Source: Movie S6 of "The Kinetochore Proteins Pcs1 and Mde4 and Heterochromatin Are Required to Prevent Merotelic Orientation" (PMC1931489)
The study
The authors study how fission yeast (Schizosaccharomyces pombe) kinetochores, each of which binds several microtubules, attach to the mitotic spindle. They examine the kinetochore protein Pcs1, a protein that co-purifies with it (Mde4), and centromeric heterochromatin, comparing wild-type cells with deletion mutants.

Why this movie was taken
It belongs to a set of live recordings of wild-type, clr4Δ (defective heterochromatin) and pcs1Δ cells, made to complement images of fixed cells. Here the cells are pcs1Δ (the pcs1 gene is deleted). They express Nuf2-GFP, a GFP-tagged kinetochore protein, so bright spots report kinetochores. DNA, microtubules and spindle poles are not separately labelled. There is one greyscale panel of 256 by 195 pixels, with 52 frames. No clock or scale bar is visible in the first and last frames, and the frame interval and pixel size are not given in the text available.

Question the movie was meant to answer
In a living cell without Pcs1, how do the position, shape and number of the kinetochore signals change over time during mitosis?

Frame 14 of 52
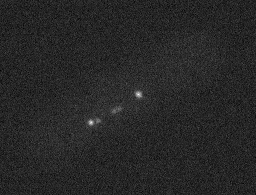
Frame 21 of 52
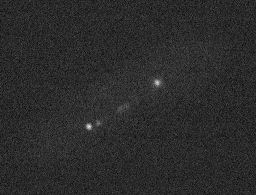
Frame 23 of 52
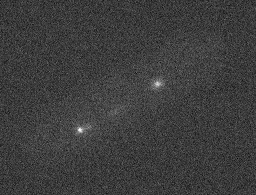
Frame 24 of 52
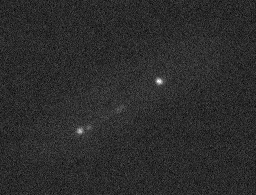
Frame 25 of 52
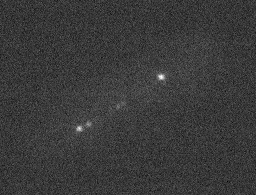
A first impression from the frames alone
A dim, axially elongated or two-lobed kinetochore signal stays near mid-spindle while the spindle doubles in length, yet its lobes hardly separate. Seen: a weak patch persists between the polar clusters from frame 14. It is often two unequal lobes along the spindle axis (clear in frames 17-19 and 25). By eye it lies at about 0.45-0.5 of the pole-to-pole distance until frame 29, while that distance roughly doubles. Lobe spacing grows little. Known: a fission yeast kinetochore binds several microtubules, and Pcs1/Mde4 were proposed to clamp these sites together. Inference: one merotelic kinetochore has two clusters of sites. The microtubules to each pole lengthen, and the kinetochore itself reaches a limit of stretch, so some linkage between sites (inner centromere chromatin, cohesin, condensin or heterochromatin) still resists without Pcs1. Two lagging sister kinetochores that remain joined would look similar.

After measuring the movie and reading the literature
Lagging kinetochore halves: no net separation in anaphase
In one fission yeast cell lacking Pcs1 (1 of 1 measurable), two spots thought to be halves of one kinetochore left mid-spindle moved slightly apart and back, and were no further apart (about 0.4 micrometres) after the spindle had doubled in length.

When one kinetochore is held by microtubules from both poles (merotelic attachment), it is left behind in anaphase and may be pulled into two halves. The question was whether the halves part further as the spindle lengthens. The sample is one laggard in one pcs1-delete cell, and without tubulin or centromere labels its attachment could not be tested.

What is seen supports the first reader. From frame 14 to frame 29 the distance between the polar clusters doubles, from 3.4 to 6.8 µm. A dim patch stays at 0.45-0.51 of that distance. Two spots fit better than one elongated spot in 11 of 16 frames; in the other five, two lobes are not demonstrated. Their spacing averages 0.41 ± 0.06 µm, with no net growth (log-log slope on spindle length -0.18 ± 0.20). Synthetic pairs as dim as the real ones showed that proportional growth over the whole interval would have been recovered (slope 1.03).

The spacing is not strictly constant, however. It rises from 0.36 to 0.47 µm in the first half, keeping pace with the spindle, and then returns to 0.37 µm. In the clear frames alone there is a weak, non-significant upward trend (rho 0.42, p = 0.20). A rise and fall suits a varying pull better than a hard ceiling.

The patch carries about one sixth of all Nuf2 signal (median 0.83 of a kinetochore equivalent), which favours one split kinetochore over two joined sisters, as do the paper's DNA measurements. Its share declines from about 1.1 to 0.8, unexplained. Both pole-side gaps lengthen equally until the patch drifts to the lower-left pole from frame 30. I infer that attached microtubules lengthened on both sides, so tension need not have risen.

The reader's further step, a limit of stretch held by some other linkage, is not shown: a steady pull on any spring would do the same, and no candidate molecule was tested. Other movies do not settle it. In one clr4-delete cell spacing grew with the spindle to 0.7 µm and then recoiled; in another it largely levelled near 5 px. The second pcs1-delete movie gave no reliable fit, and the wild type shows no laggard.

The source paper already shows this laggard. Fig. S8D marks it as split from 06:30 to 13:00 and single from 15:00, and the text explains such changes by varying tension. Only the spacing against spindle length was not found there. Relevant papers I recall could not be opened, so novelty is weakly tested. This is an ordinary instance of a known phenomenon.

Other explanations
1. True stretch limit from a linkage independent of Pcs1, about 15%. For: no net growth over a doubling of D. Against: spacing rises then falls and does not hold a ceiling; f13, on a shorter spindle, fits 8.0 px, though it may include a neighbouring spot. Needs a force or linkage perturbation; not possible here.

2. Two joined sister kinetochores, or two adjacent laggards, about 15%. For: two resolved dots; the paper reports a minority of such laggards; the patch exceeds one unit in f14-19. Against: total never nears two units (maximum 1.24). Needs a centromere tag; not possible here.

3. One elongated signal with lobes made by noise, under 10%. For: models tie or favour one elongated spot in 5 of 16 frames. Against: delta BIC 77-132 for two spots in f16-20.

4. Focus or tilt hiding a growing spacing, about 15%. For: single plane, dim patch, falling brightness share, and late frames carry much of the no-growth result. Against: polar spots sharp to f31; f28 and f29 still favour two spots, at 0.40 and 0.42 µm; injected and real growth are both detected. Tilt cannot be tested.

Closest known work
Nearest opened paper: PMC1931489, the source (passages read). Same cell, same split laggard, same merotelic reading under varying tension. Left as new: only the measurement of spacing and position against spindle length, in one cell.

PMC5966435 (opened in passages): human cells, microtubule occupancy and segregation of merotelic attachments; in the passages read, no lobe spacing against spindle length, and not yeast.

PMC6823300 (abstract only): monopolin as a crosslinker organising S. pombe mitotic kinetochores; no such measurement in the abstract.

Leads from memory, not tests: Courtheoux 2009, Gay 2012, Rumpf 2010 (fission yeast merotely) and Cimini 2004 (merotelic microtubules lengthen in vertebrate anaphase). The searches did not return them and my guessed ids could not be read. They are the likeliest places for an equivalent result.

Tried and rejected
Strictly constant spacing: rejected, because it rises 29% and then falls back. Net growth in proportion to spindle length over f13-31: rejected. A mutant difference (pcs1-delete level, clr4-delete growing): rejected, as mmc5 grows but mmc6 largely levels off; part of the early rise in mmc5 is below 4 px, where two spots are poorly resolved. mmc3 as a repeat: rejected, as two-spot fits are unsupported in f12-14 and elsewhere the second component is very unequal and may be a near-pole spot, although the paper marks that laggard as split. mmc6 f41 and f43 failed and were ignored. Absolute brightness was not used because frames are autoscaled.

